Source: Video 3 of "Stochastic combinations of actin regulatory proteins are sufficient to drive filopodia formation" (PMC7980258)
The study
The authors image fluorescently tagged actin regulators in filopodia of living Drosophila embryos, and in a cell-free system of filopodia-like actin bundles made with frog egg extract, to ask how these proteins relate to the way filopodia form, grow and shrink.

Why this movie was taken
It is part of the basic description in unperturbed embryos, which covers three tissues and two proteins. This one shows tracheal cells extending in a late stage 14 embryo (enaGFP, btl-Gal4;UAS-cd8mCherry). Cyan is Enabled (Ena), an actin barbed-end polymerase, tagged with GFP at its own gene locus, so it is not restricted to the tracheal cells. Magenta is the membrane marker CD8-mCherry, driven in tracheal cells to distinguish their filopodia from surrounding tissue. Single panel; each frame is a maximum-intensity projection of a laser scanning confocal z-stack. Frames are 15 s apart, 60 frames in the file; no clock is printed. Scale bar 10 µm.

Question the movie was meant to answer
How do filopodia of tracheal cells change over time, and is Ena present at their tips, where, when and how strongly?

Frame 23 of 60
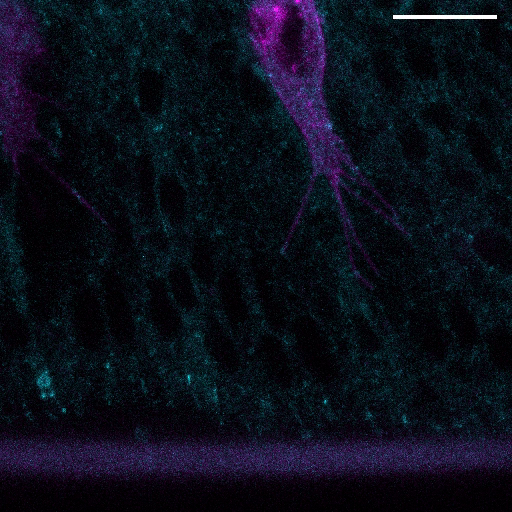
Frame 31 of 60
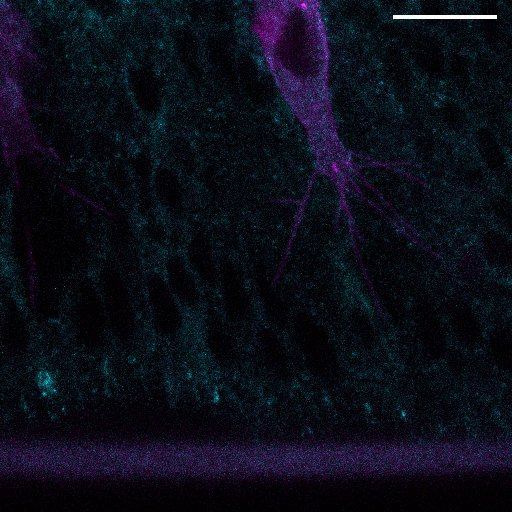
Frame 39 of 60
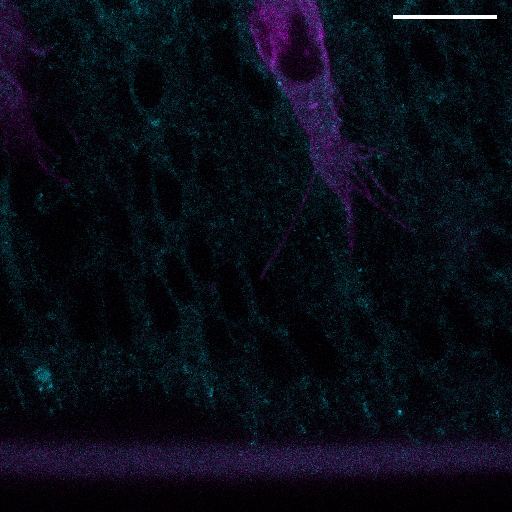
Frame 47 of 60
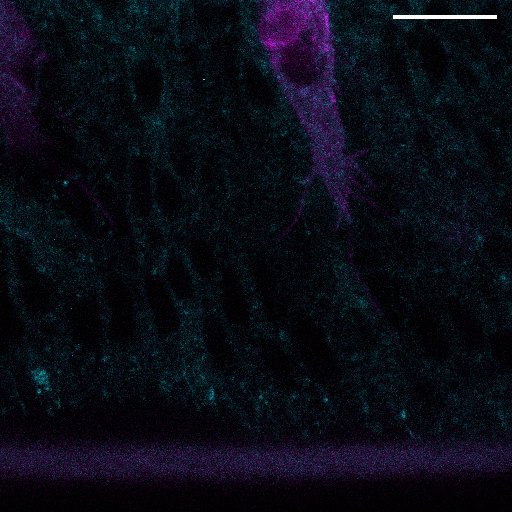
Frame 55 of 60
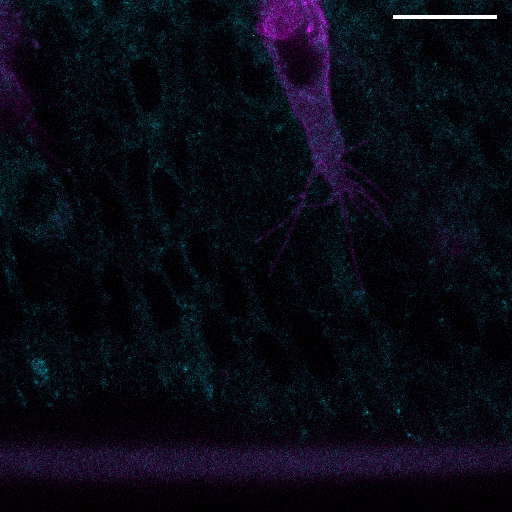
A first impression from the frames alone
The cell appears to alternate between a fan-of-filopodia mode and a body-advance mode. Seen: in frames 23-34 several filopodia lengthen together while the front barely advances. In frames 36-49 most shorten while the front broadens, advances and tapers. In frames 53-60 the taper withdraws and the fan returns. Individual filopodia vary, but this grouping suggests cell-wide coordination on top of independent tips. Inference: a shared pool of actin or membrane, or cortical contractility, may be switched between filopodia and the body. Only about one cycle is visible, so chance is not excluded.

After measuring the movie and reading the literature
Filopodial burst is real; alternation with advance is not
One fly tracheal cell lengthened most of its filopodia together for about three minutes and then lost most of that length, but its body also moved forward during the lengthening, and in none of three cells did fixed-reference measurements support switching between growing filopodia and moving the body.

What speaks for the first reader comes first. In frames 34-38 this cell's filopodia shorten while its front gains 4.6 um2, and the burst before it is real. Summed filopodial length rises from about 49 to 75 um by frame 33, falls to 34 um by frame 45 and is back at 55 um by frame 60. Counted only in tissue the body never enters, it goes 37, 64, 26, 53 um, so body catch-up does not explain it.

The alternation does not hold beyond that episode. In the fan phase (23-34) the front moved 0.15-0.55 um/min, depending on criterion and window, against 0.19-0.29 in the supposed advance phase (36-49). Front area grew in both fan phases and did not grow in 36-49. Front speed in 53-60 depends too strongly on the width criterion to use. Filopodia also differ: the central one grew in 36-49 while the others shortened, and shrank in 49-53 while they grew.

Fixed-reference length change shows no significant negative coupling to front position or area in 0 of 3 tracheal cells, that is, in none tested: this one and two in Video 4. Measured from the moving body edge, both Video 4 cells do show negative coupling to area (p 0.016-0.04), and this cell comes close. It vanishes with the fixed mask, as expected if a widening body swallows filopodial bases, the refuter the first reader named. The main-cell test finds an implanted 0.4 um antiphase component in 85% of trials but usually misses 0.2 um, so weak coupling is not excluded.

Could the tips be synchronised without any trade-off? In this cell the evidence is marginal (p 0.03 to 0.11 across settings) and depends on one sector (p 0.40 without it). Neither Video 4 cell shows it. A 75 s lag of front broadening behind the burst fails after lag search (p 0.26).

Untested: the cause. No actin or myosin was imaged, so a shared pool or contractility remains speculation. Nothing here extends past three cells in two movies with different labels and stages.

The source paper analyses individual filopodia, not cell-level length or front motion, in the text and Figs 1, 5 and 7 that I viewed. The nearest paper opened, PMC2910478, already describes filopodia through both edge advance and retraction in cultured cells. What is left is one ordinary burst in one cell. My reading, at about 75%, is fluctuating filopodia on a slowly, irregularly advancing cell.

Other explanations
1. Cell-wide synchrony of tips without trade-off (about 15%, this cell only). For: variance ratio 1.60, p 0.064; rerun with a slightly different exclusion 1.38-1.52, p 0.11, and 1.91, p 0.027 for 2-min changes. Against: dropping the right-upper sector gives 1.08, p 0.40; Video 4 shows no excess (left 0.46-0.78, p 0.94-0.99, i.e. if anything opposed; right 0.84-1.11, p 0.25-0.67). Sector maxima can swap filopodia, which weakens this test both ways.
2. Antiphase allocation of actin, membrane or contractility (about 6%). For: frames 34-38; near-edge area correlations. Against: fixed-reference tests, 0 of 3 cells; area grows in both fan phases. Mechanism untested.
3. Filopodia first, broadening after (about 4%). Main area r 0.57 at lag 75 s; p 0.04 if lag +6 is picked alone, 0.26 after lag search. Video 4 lag +6: area 0.15 and 0.03; front 0.12 and -0.28. The left cell in Video 4 peaks at lag +2 (r 0.45-0.48, p 0.39-0.50). Not established.
4. Focus or projection producing the burst: unlikely, tips extend frame by frame, but filopodia leaving the z-stack could add to losses (inference).

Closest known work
PMC2910478 (opened) is nearest: in one cultured cell filopodia form as the lamellipodium advances and keep growing as its edge retracts while the nucleus moves forward; in another, filopodia appear without ending translocation. Same: filopodial state compared with edge and body motion, no obligatory alternation. Differs: flat lamellipodial cells. Left as new: nothing established, only one burst in one fly tracheal cell.
PMC7862658 (opened in passages): fly testis myotubes; local Rho1 pulses on retracting filopodia. Local, not cell-wide.
PMC6127725 (opened in passages): filopodia lost at myotube attachment; developmental, not minute-scale.
PMC3992947 (abstract only): Ena and Dia give different protrusions.
PMC4528263 (abstract only): 'filopodial bursts' in endothelial tip cells; not read further.

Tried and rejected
First body mask was biased by the bright top of the cell; replaced by a local reference. Autofluorescent patch gave false skeleton late in the movie; removed. Near-edge antiphase in Video 4 rejected after fixed-mask and absolute-threshold checks. Lead-lag coupling rejected after lag search. My earlier statement that the front moves fastest in 53-60 is withdrawn: it depends on the width criterion. My earlier statement that a rise and fall repeats in both Video 4 cells is narrowed: peaks exist (left frame 35; right frame 41 near-edge but 28 fixed) but differ by mask. Video 4 scale read from the displayed bar (about 71 px per 10 um), as automatic detection failed. The second cell in the main movie is cut by the image edge and was not measured.

